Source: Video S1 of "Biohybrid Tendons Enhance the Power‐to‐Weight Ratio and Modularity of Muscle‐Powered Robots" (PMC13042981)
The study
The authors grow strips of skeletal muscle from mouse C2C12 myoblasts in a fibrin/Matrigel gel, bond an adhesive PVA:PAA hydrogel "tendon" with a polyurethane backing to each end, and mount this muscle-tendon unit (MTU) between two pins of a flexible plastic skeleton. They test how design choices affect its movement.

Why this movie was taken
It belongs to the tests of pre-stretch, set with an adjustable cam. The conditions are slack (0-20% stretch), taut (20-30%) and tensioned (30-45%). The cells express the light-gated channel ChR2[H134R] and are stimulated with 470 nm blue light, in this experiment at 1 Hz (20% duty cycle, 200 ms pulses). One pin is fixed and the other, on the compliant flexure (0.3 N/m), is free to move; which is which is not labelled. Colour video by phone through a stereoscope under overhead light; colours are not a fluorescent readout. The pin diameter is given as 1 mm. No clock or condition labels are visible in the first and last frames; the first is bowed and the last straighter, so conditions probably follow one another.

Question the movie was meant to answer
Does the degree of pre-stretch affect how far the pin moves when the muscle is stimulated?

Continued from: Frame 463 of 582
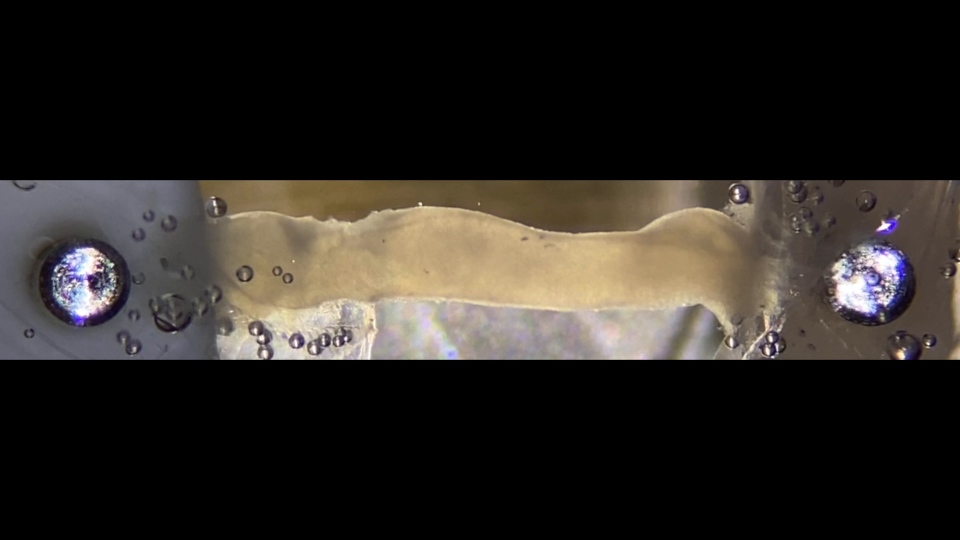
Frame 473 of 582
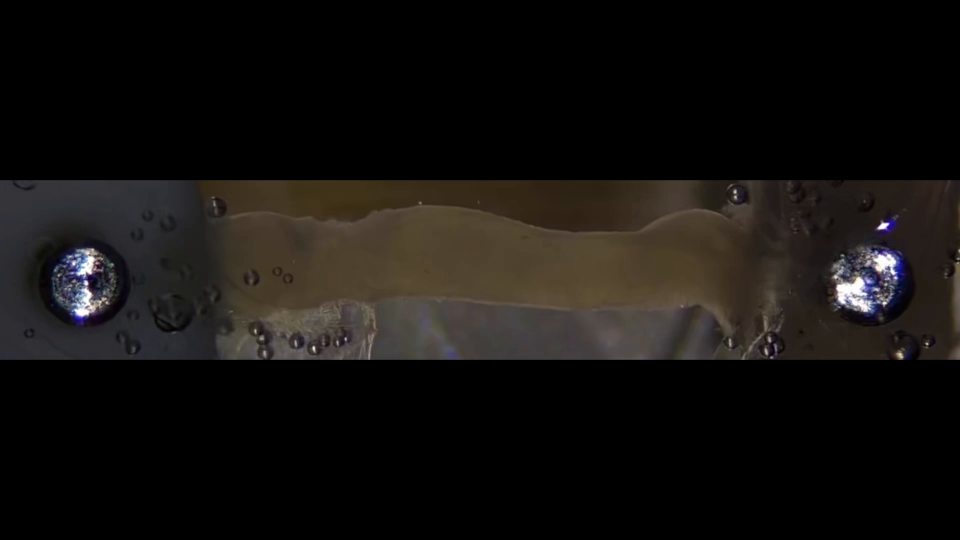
The taut muscle answers this pulse with another twitch of the same size. Pin and tendon are at rest in the first lit frame, well on their way by about 70 ms, and fully drawn in at about 100 ms, when the pin has moved about 29 µm. The opposite pin holds still, so one side is being pulled in. The pull then eases under continuing light, and by the current frame, just after the light ends, about half the peak remains.

The early peak is what a single calcium release would give, and the fall that follows while ChR2 is still lit means prolonged light does not sustain force. In mouse soleus, light pulses beyond 50 ms likewise add no twitch force, and continuous light gives a transient contraction (PMC4475236).

A loose bubble over the strip drifts before the light and is not contraction. The tendon marks and the pin keep step again, so the hydrogel is transmitting most of the pull. With the bow gone, less of the shortening is lost on the way, which makes slack the main reason the earlier pin stroke was smaller.

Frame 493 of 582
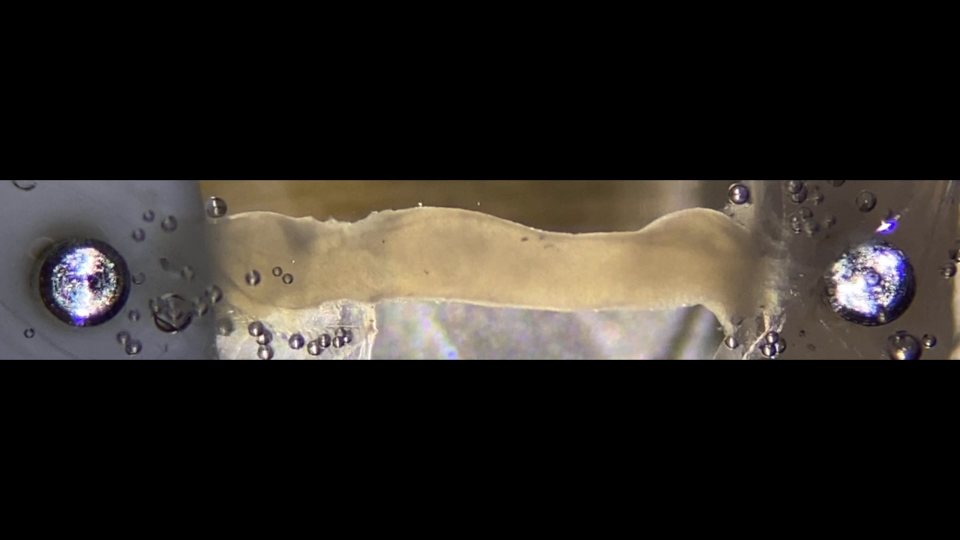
The taut muscle relaxes from its twitch and then rests. The pin moves back outward by the remaining 14 µm or so, its tendon with it, while the opposite pin stays put. Most of the return is over within three or four frames, a little over 100 ms, followed by a small tail, and the marks then hold still. There is no visible late contraction.

The pin's recovery takes about as long as in the slack recording, so pre-stretch has not visibly slowed relaxation. Calcium reuptake and cross-bridge detachment probably set the pace, with elastic recoil of the flexure and the stretched tissue helping. The strip also straightens back sideways: its middle returns by 15-20 µm, while its lengthwise position there scarcely changes. Length is recovered mainly between mid-strip and the moving tendon.

The pin returns to the same place within measurement error, so no active tension is carried into the next pulse.

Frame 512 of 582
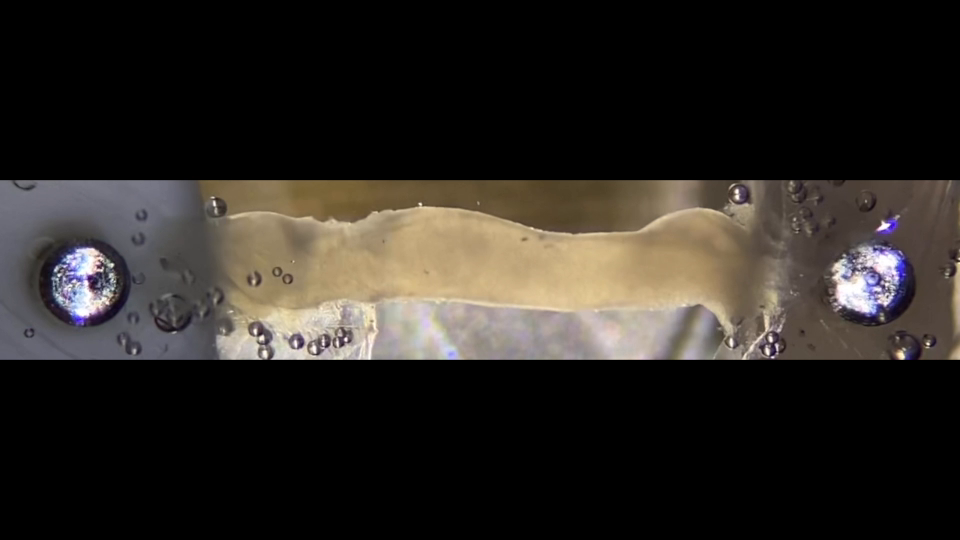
The taut muscle completes another full twitch cycle, and the pull again reaches the pin. The pin barely moves in the first lit frame, peaks about 29 µm inward some 100 ms after onset, and has already given back a third or more when the light ends. About 100 ms into the dark only about a quarter of the peak remains, and it is then lost in a short tail. The opposite pin stays put.

Tendon marks follow the same course, 30 µm over most of the sheet and about 40 µm beside the muscle, so the hydrogel transmits the displacement with only modest stretching or shear. That is a large change from the slack strip, whose tendon moved up to three times as far as its pin. Loose bubbles rearrange over the opposite tendon late in the dark phase, which is not contraction.

The stroke matches the earlier taut pulses, so the myotubes reset fully in one second. It remains only about 0.5% of the strip's length, far less than a 0.3 N/m spring should permit a strong muscle, so limited activation or the gel's own stiffness probably also restrains it.

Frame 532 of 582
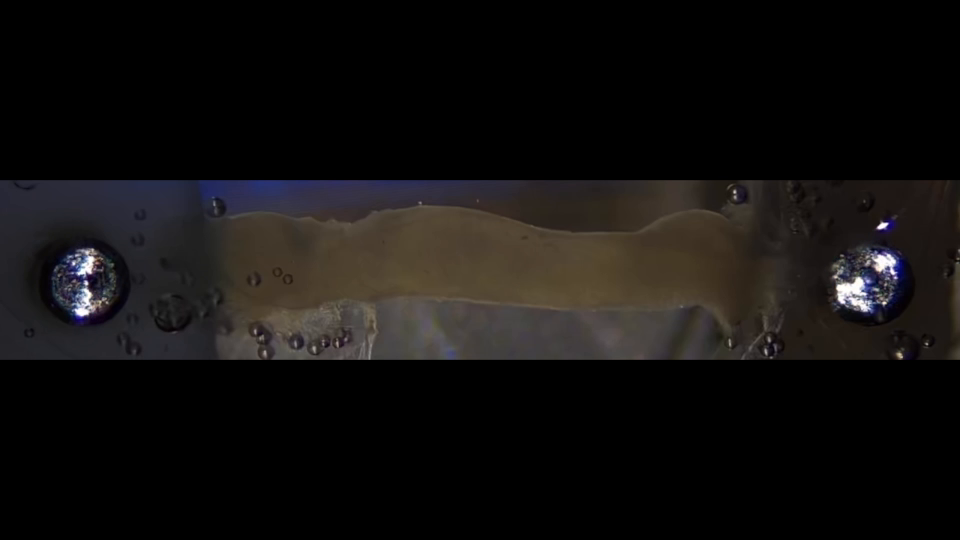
The taut muscle rests through the dark phase, then twitches again. While dark, the pins and tendon hold still, so the myotubes show no spontaneous contraction. With the light on, the moving pin is drawn in by about 29 µm, peaking at about 100 ms, and its tendon by 30-40 µm. By the current frame, just after the light ends, the pin has come back to about 17 µm. The opposite pin does not follow.

The stroke matches earlier taut twitches, so there is no visible fatigue or summation at 1 Hz, as expected if calcium is cleared between pulses. The shortening is uneven along the strip. Marks in its middle stay within a few micrometres lengthwise, whereas the 2.4 mm between them and the moving tendon shortens by about 30 µm, a little over 1%. The narrower waist and the bulge lie in that stretch, so myotubes there may contract more, or the tissue there may simply be softer. The straighter strip now gives a clearly larger pin stroke than the bowed one.

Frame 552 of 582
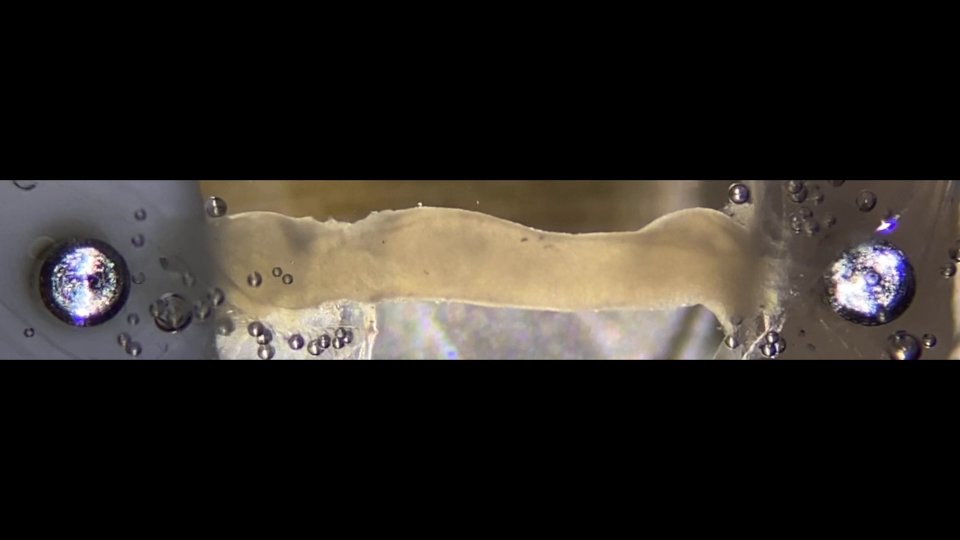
The taut muscle relaxes again and then rests before the next pulse. The pin has about 17 µm left to recover when the light ends. It gives up only a few micrometres over the first two or three dark frames, then drops to about 5 µm by 100 ms and reaches rest through a short tail. The tendon keeps pace and the opposite pin does not follow. Bubbles regrouping below the strip are loose and not a sign of contraction.

Relaxation therefore started under the light, slowed around light-off, and then finished. One possible reading is that a brief calcium release gives the early peak and remaining ChR2 depolarisation supports a lower level until shortly after the light stops; uneven recoil of gel and flexure could look the same.

If the strip shortened evenly, its middle would move about half as far as its end. It scarcely moves lengthwise, in lit and dark views alike, so shortening is concentrated near the moving tendon. Stroke and resting pin position repeat earlier taut cycles, with no visible fatigue.

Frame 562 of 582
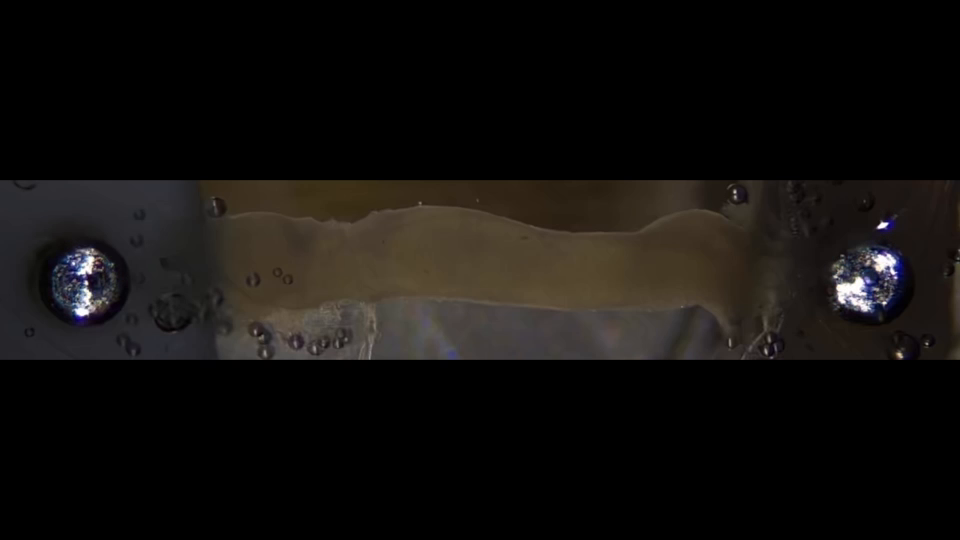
The taut muscle gives one more twitch, timed to the light like those before it. Through the dark phase and into the first lit frame, pin and tendon stay near rest. They then move quickly, and about 100 ms after onset the pin is about 30 µm inward and the tendon 30-40 µm. The opposite pin stays put. The pull falls again under the light, and just after it ends about half of it, some 14-15 µm at the pin, remains.

That remainder fits calcium and attached cross-bridges outlasting the ChR2 current, which decays in tens of milliseconds, while the earlier fall shows that force had already peaked.

The stroke matches earlier taut pulses, with no visible fatigue. Straightening the strip has therefore raised pin travel from about 16 to about 29 µm. The tendon beside the muscle moved at least as far when slack, so better transmission accounts for the gain more readily than stronger contraction. No tensioned recording has appeared so far to test more stretch.

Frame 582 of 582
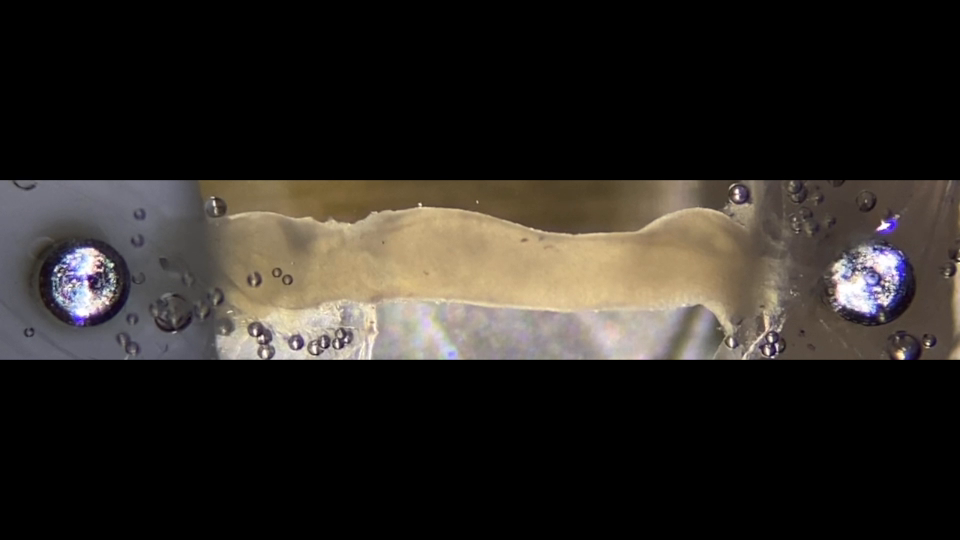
The taut muscle relaxes from its last twitch and ends the movie at rest. The pin moves out by its remaining 14 µm or so, most of it within 100 ms of the light ending, and its tendon returns with it. The opposite pin stays put. The return again fits calcium reuptake and cross-bridge detachment, with elastic recoil of the flexure probably helping.

The pin comes home within 2-3 µm of where it began, so repeated twitching under this stretch leaves no residual contraction along the pin line. The middle of the strip has drifted sideways by about 10-15 µm over the recording, probably passive settling.

Every pulse gave a twitch in both conditions, with pin strokes of about 16 µm slack and 29 µm taut, each repeatable to about 1 µm. Straightening the strip thus nearly doubled the pin's travel, mainly because tendon and pin now move together. Both strokes remain far below what so soft a flexure would allow, so limited activation or the strip's own stiffness probably sets the ceiling. No tensioned recording was seen, so the effect of greater stretch remains untested here.

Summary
This is engineered C2C12 muscle whose ChR2 lets blue light depolarise the myotubes. Calcium release and myosin force should follow, though neither is measured here. Hydrogel tendons carry the pull toward the pins, and a compliant flexure opposes it. In the slack recording (frames 121-296) the strip arches between the pins. Each of its six pulses gives a twitch: the moving pin is drawn in by about 16 µm, the tendon beside the muscle by up to 54 µm, and mid-arch marks close by 2-3% as one limb of the arch dips toward the pin line. In the taut recording (frames 417-582) the strip runs nearly straight and the pins sit about 20% farther apart. Each of its five pulses moves the pin about 29 µm, with the tendon moving 30-40 µm. The other pin stays still in both. The pull peaks about 100-130 ms after light onset, starts to fall before the light ends, and is nearly gone 0.2-0.25 s into the dark. There is no visible fatigue or summation. The pins return to rest, while the soft slack tendon and strip slowly creep by 10-20 µm.

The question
Between the two conditions filmed, yes. Pin travel was about 16 µm slack and 29 µm taut, repeatable to about 1 µm within each recording, with the opposite pin fixed as a control. The gain is mostly transmission. In the bowed strip, shortening reshapes the arch and pivots or shears the tendon, whose largest movement is about three times the pin's; in the straight strip pin and tendon nearly match. The slack muscle shortened at least as visibly, so stronger contraction is not needed to explain the difference, though improved sarcomere overlap is not excluded. Another recording of what appears to be the same taut strip, at 1 Hz (Video S2), also gives about 30 µm. The limits are that no tensioned recording is included, the slack and taut strips may differ, and one of each was filmed. At 0.3 N/m the strokes need only about 5 and 9 µN.

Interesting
1. Relaxation begins while the light is still on: the taut pin has lost about 40% of its peak displacement before light-off. Prolonged ChR2 depolarisation may not sustain calcium release; in mouse soleus, continuous light gives only a transient contraction (PMC4475236). Confidence is high for the timing and low for the cause. Calcium imaging with pulses of 20-200 ms would test it; if correct, shorter pulses should give nearly the same stroke.

2. In the slack strip, tendon marks beside the muscle move about 54 µm but those level with or beyond the pin only 7-20 µm, so the sheet probably pivots or shears under an off-axis pull. Confidence is high for the gradient and moderate for the mechanism. Mounting a slack strip in line with its pins, or stiffening the tendon, should raise pin travel without changing the muscle.

3. The taut strip shortens unevenly. Its middle hardly moves lengthwise, while the stretch nearest the moving tendon, which includes a narrow waist and a bulge, shortens by a little over 1%. Myotubes there may be better aligned or more strongly activated, or the tissue softer. Confidence is moderate for the pattern and low for the meaning. Surface strain mapping across cam settings, with sarcomeric α-actinin staining, would show whether strain follows sarcomere length and alignment.

